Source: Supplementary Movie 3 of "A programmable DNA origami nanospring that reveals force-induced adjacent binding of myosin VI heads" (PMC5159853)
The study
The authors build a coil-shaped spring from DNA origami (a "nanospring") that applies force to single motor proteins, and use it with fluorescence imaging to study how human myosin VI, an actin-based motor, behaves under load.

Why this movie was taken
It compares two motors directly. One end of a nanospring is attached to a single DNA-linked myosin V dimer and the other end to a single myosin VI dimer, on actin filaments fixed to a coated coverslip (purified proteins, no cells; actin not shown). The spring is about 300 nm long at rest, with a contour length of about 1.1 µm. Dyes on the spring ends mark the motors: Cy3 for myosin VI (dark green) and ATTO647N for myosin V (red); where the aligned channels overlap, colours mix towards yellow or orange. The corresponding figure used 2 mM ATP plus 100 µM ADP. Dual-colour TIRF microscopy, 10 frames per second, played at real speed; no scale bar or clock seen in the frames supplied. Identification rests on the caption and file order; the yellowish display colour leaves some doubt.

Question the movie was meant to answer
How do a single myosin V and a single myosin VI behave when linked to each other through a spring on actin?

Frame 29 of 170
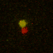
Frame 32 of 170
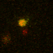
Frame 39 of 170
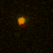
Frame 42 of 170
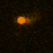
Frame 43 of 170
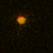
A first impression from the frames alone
Myosin VI moves in bursts, often just after a release, then stands still at any load. Seen: myosin VI retreats in 25-39, 59-73 and 89-97, and is nearly still in 42-58, 73-87 and 97-141. The bursts include the periods after myosin V's releases near 31-32 and 58-59, and after myosin VI's own release at 89. Gap alone does not sort the two states: it moves at gaps of about 0.7-1.2 spot widths in 25-32, yet is still at about 0.6-0.8 in 54-58 and on the slack to moderately stretched spring of 97-112. Inference: myosin VI may switch between a stepping and an anchored mode, with memory lasting about a second. A sudden load drop or fresh rebinding may start the stepping mode. Known: backward load and ADP can lengthen myosin VI's bound states, but that alone predicts mobility when slack.

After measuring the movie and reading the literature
Myosin VI pauses at low and high load
In one pair of motors joined by a DNA spring, myosin VI alternated between walking at normal speed and standing still, and three of its six pauses began while the spring was slack or nearly so, but letting go of the spring did not reliably set it moving and the published figure already plots this trace.

Myosin VI walks towards the minus end of actin and myosin V the other way. Here one of each is joined by a DNA spring. The first reader saw myosin VI move in bursts and stand still between them, whatever the load, and proposed that a release of load starts the moving mode.

That trigger did not survive. Of four myosin V releases, one (frame 59) was followed by a start, one (32) fell within a run, and two (39, 95) were followed by a stop; speed after release did not clearly exceed speed after random frames (p 0.067 and 0.127). A run followed myosin VI's own rebinding at 89, a single case.

The bursts and pauses themselves are real. Two trackers agree on runs of 139-225 nm/s and pauses within about 20 nm/s of zero, and myosin V kept moving through the low-load pauses, ruling out drift or frozen frames. Scale comes from Fig. 3a, which plots this trace.

Load matters: above 620 nm extension 87% of windows are slow. But 3 of 6 detected pauses began at 300 nm or less. Simulated steppers obeying the published force-velocity curve and facing the recorded myosin V positions gave 0.24-0.99 such pauses, with P 0.003-0.073 depending on stiffness and stepping kinetics. That is a modest excess, tested with a cut chosen after the fact, in one complex. Long pauses alone are ordinary: 42-73% of simulations had one of 3.8 s or more. What looked like one 4.4 s stop from low load contains an 18 nm shift at 105-106; its long part began at about 395 nm, for which P is 0-0.08.

Other movies add little. In Movie 2 one cycle parks at moderate load; no pause on a slack spring was shown in any of three movies.

The source paper plots these plateaus (Fig. 3a), includes stalls below 1 pN (Fig. 2g), and reports stalled dwells of seconds (Supplementary Fig. 7e). Its model ties anchoring to load (Fig. 5), though unloaded heads are sometimes adjacent (Fig. 4d). Pausing of multi-motor myosin VI scaffolds is also in print.

Seen: run-and-pause motion, including brief pauses at low load. Untested: their cause. An ADP or adjacent-head state, actin irregularity and transient sticking all remain possible. I judge this mostly ordinary and already plotted.

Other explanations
1) Load alone, with average published kinetics. For: 87% slow above 620 nm; 71-88 and a long pause somewhere are expected. Against: low-gap pauses 3 seen, 0.24-0.99 expected, P 0.003-0.073. About 0.4.

2) Spontaneous (untriggered) entry into an anchored state, for example ADP-bound or heads adjacent. For: 3 of 6 pauses start at low gap; 100 uM ADP present; Fig. 4d shows a minor adjacent-head population even without load. Against: small excess, heads not seen, one complex. About 0.25.

3) Actin defect, wandering off axis, or transient sticking to glass or actin. For: it would be load-independent. Against a permanent roadblock: the 97-141 site was crossed at 25-30. Untestable further, actin unseen. About 0.25.

4) Release starts a stepping mode with about 1 s memory. For: 59, and the run after myosin VI's own rebinding at 89. Against: 3 of 4 myosin V releases did not start a run; p 0.067-0.127. About 0.05.

5) Drift, frozen frames, focus, tracker: excluded. Filament end at 71-88: untestable.

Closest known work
Nearest: PMC5159853 (source, opened). Same: this very trace (Fig. 3a), run-then-stall, some stalls below 1 pN (Fig. 2g). Left as new: only the count of 3 of 6 pauses starting at 300 nm or less, in one complex.
PMC8908270 (opened, passages): myosin VI trajectories with counted pauses; differs in multi-motor DNA scaffolds on keratocyte actin, attributed to poor motor coordination.
PMC5762158 (opened, passages): reviews load/ADP switching between transport and anchor (Altman 2004, Chuan 2011, Oguchi 2008, themselves not opened); load-driven.
PMC3601099 (opened, passages): myosin VI stepping rates and backward steps, no spring.
PMC5111058 (opened, passages): generic run-and-pause theory, no myosin VI data.
PMC9342898 (opened): search for pause/stall/stationary words found nothing relevant.
PMC4377546 (abstract only): myosin V and VI on DNA scaffolds.

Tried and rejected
Release trigger: 1 of 4, p 0.067-0.127. My own earlier view of 97-141 as one 4.4 s stop: dropped; the first null (0 of 2,000) required stillness throughout a window picked afterwards, a fairer null gives a still run of 44 frames or more somewhere in 90-156 in 27-69%, and there is an 18 +- 4 nm shift inside it. My earlier remark that the 107-141 gap was an underestimate from mis-tracking was wrong: recleaned mean 640 nm. Drift, freezing, focus, tracker bias. Permanent roadblock. Movie 5 peak tracking jumped between spots and gave no numbers. A check failed and was rerun as 27. Seven title-and-abstract searches found no paper on release-triggered myosin VI bursts; this is not proof of absence. Tests that cannot be run here: many pairs, ADP titration, head tracking, actin imaging.

